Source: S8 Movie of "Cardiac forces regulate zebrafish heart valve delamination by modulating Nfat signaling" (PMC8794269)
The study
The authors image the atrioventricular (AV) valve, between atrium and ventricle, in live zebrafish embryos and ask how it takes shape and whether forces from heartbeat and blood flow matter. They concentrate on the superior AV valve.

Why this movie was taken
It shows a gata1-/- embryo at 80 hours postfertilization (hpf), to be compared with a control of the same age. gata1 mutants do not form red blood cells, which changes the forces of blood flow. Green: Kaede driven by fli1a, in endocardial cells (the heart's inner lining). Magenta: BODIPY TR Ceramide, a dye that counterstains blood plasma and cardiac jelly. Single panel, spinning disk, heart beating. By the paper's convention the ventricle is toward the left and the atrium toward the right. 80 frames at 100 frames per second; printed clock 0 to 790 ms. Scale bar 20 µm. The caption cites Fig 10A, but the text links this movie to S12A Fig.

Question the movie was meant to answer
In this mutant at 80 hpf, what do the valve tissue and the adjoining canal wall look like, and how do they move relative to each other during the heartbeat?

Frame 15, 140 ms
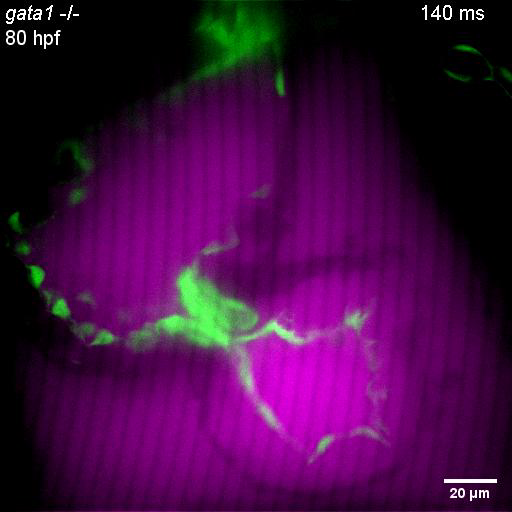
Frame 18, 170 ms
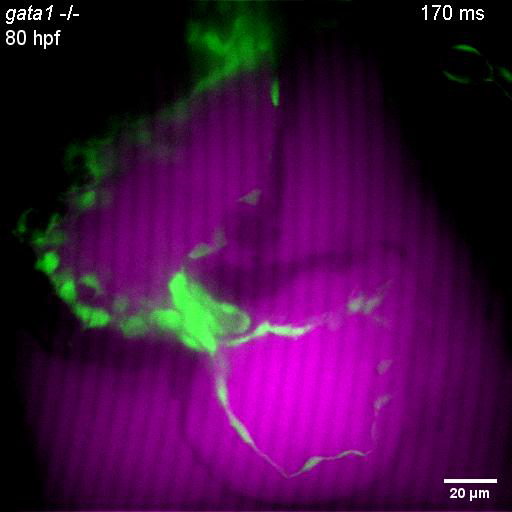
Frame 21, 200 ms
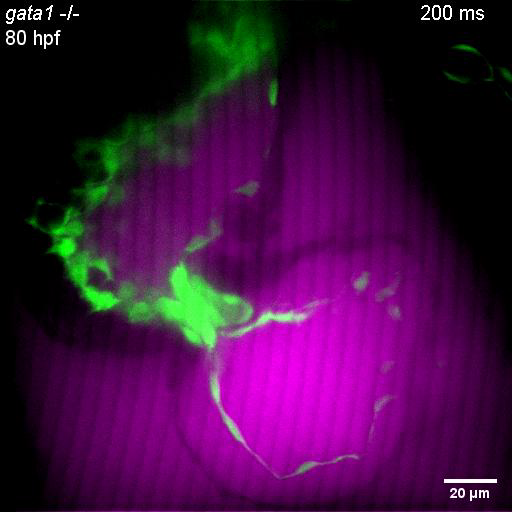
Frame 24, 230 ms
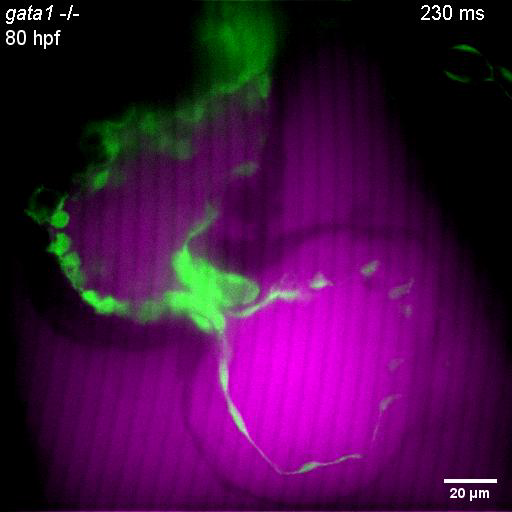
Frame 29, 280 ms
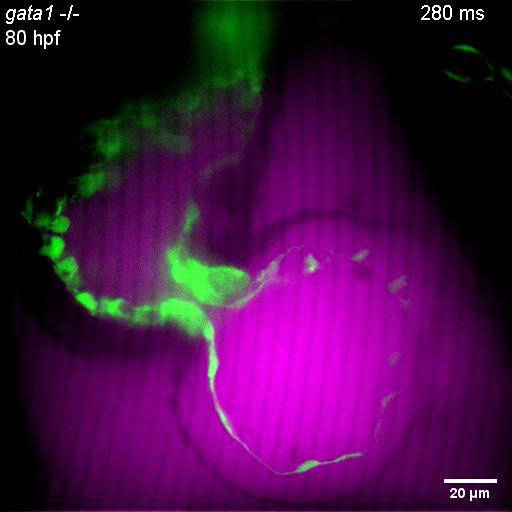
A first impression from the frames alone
The lining joined to the ventricular tip thins almost to nothing in ventricular systole, marking a possible future site of leaflet release. Seen: in atrial systole (frames 10-12, 66-68) the ventricular lining reaches the tip as a bright curved strand. Through ventricular systole (frames 18-21, 73-77) the stretch between the pointed tip and the next endocardial cell is a dim thread or near-gap, and it returns as a tapered strand by frames 24-25 and 79-80. The notes call the junction continuous, but it is least certain in the phase when a freed leaflet would show its edge. Inference: the junction may be a stretched, mechanically weak point that later parts. Alternatives are a cell boundary with little Kaede, or the strand leaving the plane.

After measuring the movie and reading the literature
Dim link beside valve tip survives leaflet release
In one zebrafish embryo without red blood cells, the thin heart lining beside the valve dims in both recorded beats as the valve closes, yet 18 hours later, when the leaflet is scored as free, a faint continuous link is still there, which argues against the dim spot being where the tissue tears.

In this gata1 mutant the ventricular lining meets the thick superior valve mass at its ventricular corner. The first reader saw the lining there fade almost to nothing in ventricular systole and suggested a stretched weak point that later parts.

The fading is real in 2 of 2 recorded beats. Net Kaede at the weakest point is 52-61 in atrial contraction and 15-18 with the valve closed. But it begins as the valve closes, at frames 13-14, and a shallower dip lasts all through rest (net 26). The exceptional phase is the brightening in atrial contraction.

Two tests limit what can be said. Whether any thread spans the dim stretch is undecided: light from the bright neighbours could account for the signal in 10 of 18 closed-valve frames. And the test that would settle the prediction, following this junction in volume from 80 to 98 hpf, cannot be run.

Dimness itself says little about strength. Between this cell and the next along the same lining, net Kaede is essentially zero in 9 of 9 frames. Kaede marks cell bodies well and flattened borders poorly, and display black is clipped. Signal at the next cell's position more than doubles between rest and closure, as expected if the lining moves through one focal plane or is compressed. That cause is inferred. Some real lengthening is possible: the traced path is about a third longer at closure than at rest. Yet atrial contraction, with resting length, has about twice the signal, and over all frames the correlation is weak (-0.21, p = 0.06).

The prediction is tested indirectly by S9, this embryo at 98 hpf, scored as released. A faint strand is still at the arrowed corner; its minimum stays above shifted null paths in 12 of 12 closed-phase frames over two beats. This is one embryo, and planes may not match. In a membrane-marked embryo before release, not a mutant, the lining is a continuous thin curve through the beat. The paper's drawings agree: the cleft opens below the lining, between leaflet and wall, and the lining persists as wall. The future cleft mouth does lie near this corner, as the paper already shows, but the evidence is against release by breaking the strand.

The paper reports the unsplit state, later splitting and the site; I found no description of the cyclic dimming there, and searches found no direct account. What remains is probably an ordinary property of thin endocardium imaged in one plane of a beating heart.

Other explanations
(a) Reversible lengthening each beat, about 30% as a contributor (not exclusive). For: path about 20-21 µm closed against 15.3 at rest, cross-section signal 185 to 128-137; rank correlation -0.53 in moving frames. Against: -0.21, p = 0.06, over all frames; atrial systole has resting length (15.3-15.7) but about twice the signal; ends are not material points, and neighbour blur contaminates the neck signal.
(b) Weak point that parts, as proposed, about 7%. Against: at 98 hpf, scored as delaminated, this embryo (1 of 1) still has a faint strand, minimum net 9-13 in 12 of 12 closed-phase frames, against minima of 1 or less on shifted null paths. Null medians were mostly 0-6 against 18-21, but up to 18 in frames 22 and 59 where a shifted path may cross other tissue. The paper draws the lining kept as canal wall. For: the cleft opens within micrometres of this corner. The decisive test, following this junction in volume between 80 and 98 hpf, cannot be run; the planes may not match.
(c) Small release already at 80 hpf, about 5%: undecided by Kaede alone in 10 of 18 frames, but no plasma pocket behind the mass, and the authors score it unsplit.
(d) Pure display or codec artefact, about 3%: clipping deepens the look, but the phase repeats in 2 of 2 beats.

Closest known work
PMC8794269 (source; opened by passages and five figures) is nearest: same embryo and site, the cleft's position and persistence of the wall layer. Left as new: only the cyclic dimming, in one embryo. PMC4894956 (opened by passages): superior valve cells come from the ventricular inner curvature, connection to the wall visible in the beating heart, strong deformation stated in general; no measurement here. PMC13025464 (2026 review; opened by passages): covers leaflet delamination; the returned passages do not mention this. PMC11095463 and PMC6779468 (abstract openings only, not opened): different question.

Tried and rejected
Withdrew my claim that a thread stays visible throughout: the blur test supports it in only 8 of 18 frames. Stretch alone: fails in atrial systole and weakens over all frames. Plasma behind the tip: none seen. First path tracing picked wrong minima in several frames and was redone near the mass. In S9 a null test was added because the net measure is biased upward; the strand's minimum passes in 12 of 12 frames.

